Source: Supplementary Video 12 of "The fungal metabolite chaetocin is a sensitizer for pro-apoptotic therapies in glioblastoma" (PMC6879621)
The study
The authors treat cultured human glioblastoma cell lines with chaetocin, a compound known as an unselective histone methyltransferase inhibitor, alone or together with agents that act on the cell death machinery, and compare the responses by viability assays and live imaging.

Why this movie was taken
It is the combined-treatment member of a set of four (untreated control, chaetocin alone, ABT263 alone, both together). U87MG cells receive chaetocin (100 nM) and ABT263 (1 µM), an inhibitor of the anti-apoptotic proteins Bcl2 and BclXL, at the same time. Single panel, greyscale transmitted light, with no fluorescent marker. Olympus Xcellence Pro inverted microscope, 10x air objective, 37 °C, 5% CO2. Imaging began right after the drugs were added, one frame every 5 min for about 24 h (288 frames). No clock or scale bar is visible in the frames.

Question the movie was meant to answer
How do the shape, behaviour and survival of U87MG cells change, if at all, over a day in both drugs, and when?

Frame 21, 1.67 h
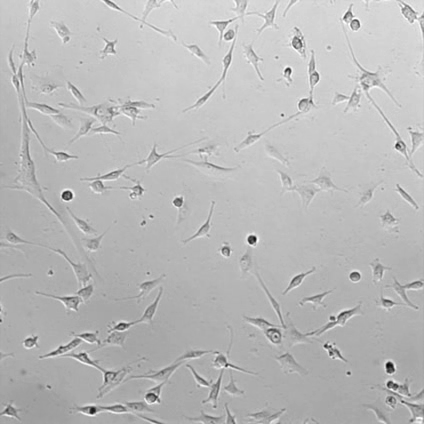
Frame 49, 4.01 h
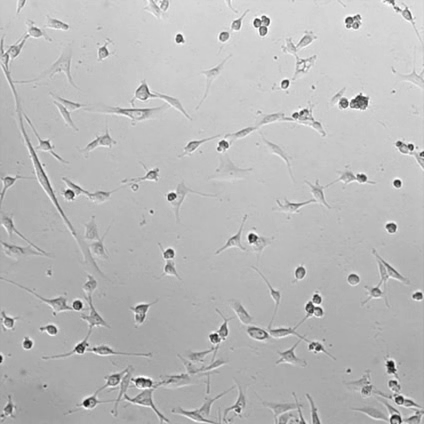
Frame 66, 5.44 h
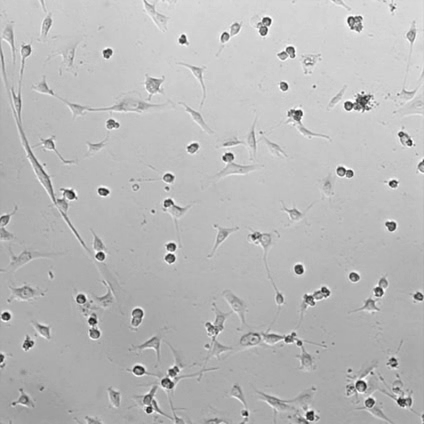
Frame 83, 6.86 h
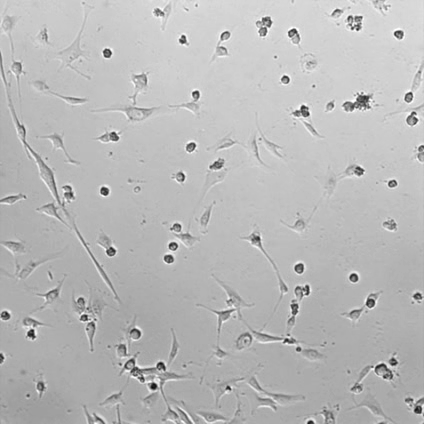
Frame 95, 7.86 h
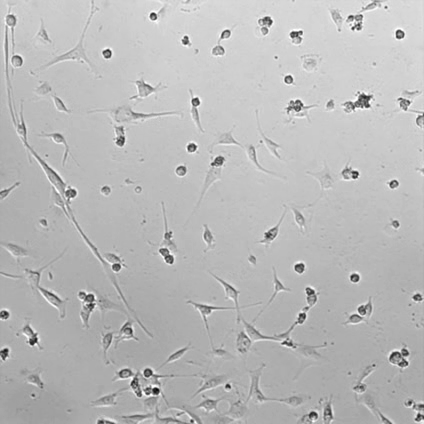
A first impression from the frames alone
One flat cell with a large oval nucleus-like body stays spread while its neighbours round, die or leave. Seen: by about 1.3 h a cell here shows a broad oval with a dark central dot, and a similar flat cell is present in most sampled frames to about 17 h. It hardly migrates and I see no complete rounding in the sampled frames, while adjacent spindles collapse or crawl past. Its central region becomes paler and more granular from about 14 h. The notes never treat it. Inference: it could be a polyploid or senescent-like survivor with strong adhesions. The oval could also be a cell-in-cell structure or large vacuole rather than a nucleus with nucleolus. Known from other work: senescent cells often depend on BclXL, so survival of a truly senescent cell in ABT263 would be notable.

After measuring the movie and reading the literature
One flat cell outlasts several neighbours under two drugs
In one drug-treated dish a single broad glioblastoma cell can be followed for about 17 hours without dying while several neighbours round up, but with only five large flat cells followed (three persisted) this cannot be told apart from the roughly one in three cells that the authors already show surviving.

What could not be tested comes first. Whether large flat cells outlive spindles needs fate curves by cell size; my tracker swapped cells and my segmentation merged them. Whether the cell is polyploid or senescent needs a DNA label and X-gal, which the movie lacks. Only five large flat cells were followed by eye.

What is seen is one real cell. It can be followed from 1.4 h to 18.8 h with small steps (match weaker after about 16 h) and a body with the same ring and dots is visible again at 20.2-21.4 h. After it flattens I see no complete rounding. It begins compact and refractile, touching a round cell that re-spreads and leaves, and only then flattens. It moves 65 pixels net in 17 h, slow but within the range of other tracks. The oval is the thick centre of the cell; a ring about 10 pixels wide at one end holds one dot and later two, which fits a nucleus with nucleoli better than a swallowed cell. That identity is inferred. The late paling is not a focus change.

Does its survival need a special cause? The authors' count leaves about 38% of cells at 18 h and a third at 24 h (Fig. 3H), so a persistent cell picked afterwards is expected. Of five large flat cells in the two combination movies, three persisted and two collapsed. The collapses are the giant at the left of this movie and an apparently binucleate cell with WEHI539. Against my first reading, a second large cell in this movie rounds at 14 h, re-spreads within an hour and keeps its shape to 24 h. Three of five is compatible with one-third survival and with a modest advantage. It shows only that a large flat shape does not guarantee survival, and that rounding in this movie is not always death. Similar large or granular cells occur in control, chaetocin and ABT263 movies, so the shape does not require the combination.

The authors found X-gal in 12% of control and 15% of chaetocin cells, so a senescent-like cell is plausible without being drug-made. Navitoclax usually kills enlarged senescent tumour cells, but it did not lower the senescent fraction in A172 glioblastoma cells, so such a survivor would have precedent.

I conclude: observation partly confirmed; special-survivor interpretation cannot be decided; ordinary fractional survival is the simplest account.

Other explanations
Senescent-like or polyploid cell that resists ABT263 (about 20%). For: broad, granular, slow; ring larger than in most comparison fits (5 versus 3.5 px, but those fits stopped at their lower search limit); a second large cell also survives to 24 h; X-gal positive cells are 12% in control and 15% with chaetocin. Against: no marker; 2 of 5 large flat cells collapse; similar granular shapes in control and chaetocin.
Cell-in-cell or vacuole with an engulfed body (about 8%). For: crisp ring, central dot, crescent-like dark rim, a round partner at frame 1. Against: the partner visibly leaves; the ring does not shrink over 17 h; two dots later.
Dead adherent remnant late on (about 4%). For: paling. Against: shape still changes at frames 196-224 and 244-258.
Different cells in succession: argued against by tracking at frames 18-226, open after 230. Focus or drift as cause of the late paling: not supported.

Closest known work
Nearest opened: the source PMC6879621, same cells and drugs, reports the surviving fraction and X-gal background. PMC9406955 (opened passages): temozolomide-induced senescent glioblastoma lines given ABT263; LN229 senescence fell, A172 senescence did not although apoptosis rose; different lines and inducer, no single cell followed. PMC12294909 (opened passages): glioma stem cells become enlarged, flattened and multinucleate with CEP-1347 and die with navitoclax; opposite outcome, population level. PMC7530780 (opened passages): enlarged, flattened, granular senescent tumour cells killed by ABT263 through BCL-XL. Abstracts only: PMC4854923 (navitoclax is senolytic in some, not all, cell types); PMC4461398 and PMC4207462 (fractional killing by TRAIL from cell-to-cell variability). What is left as new: only the life history of this one unlabelled cell.

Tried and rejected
My own first claim that large flat cells are not spared: withdrawn, because a second large cell in the main movie rounds at frames 171-179, re-spreads by 183 and is alive in shape at 288, making the count 3 persisting of 5. Automatic fate comparison of 27 cells: tracks swapped. Size-based census: segmentation merged cells. Ring-size comparison: qualitative only, fit at its limit in most comparison cells. Replacement by other cells: rejected for frames 18-226. Focus loss: rejected for the late paling. Searches for polyploid survivors of navitoclax and for entosis in glioblastoma gave no match.

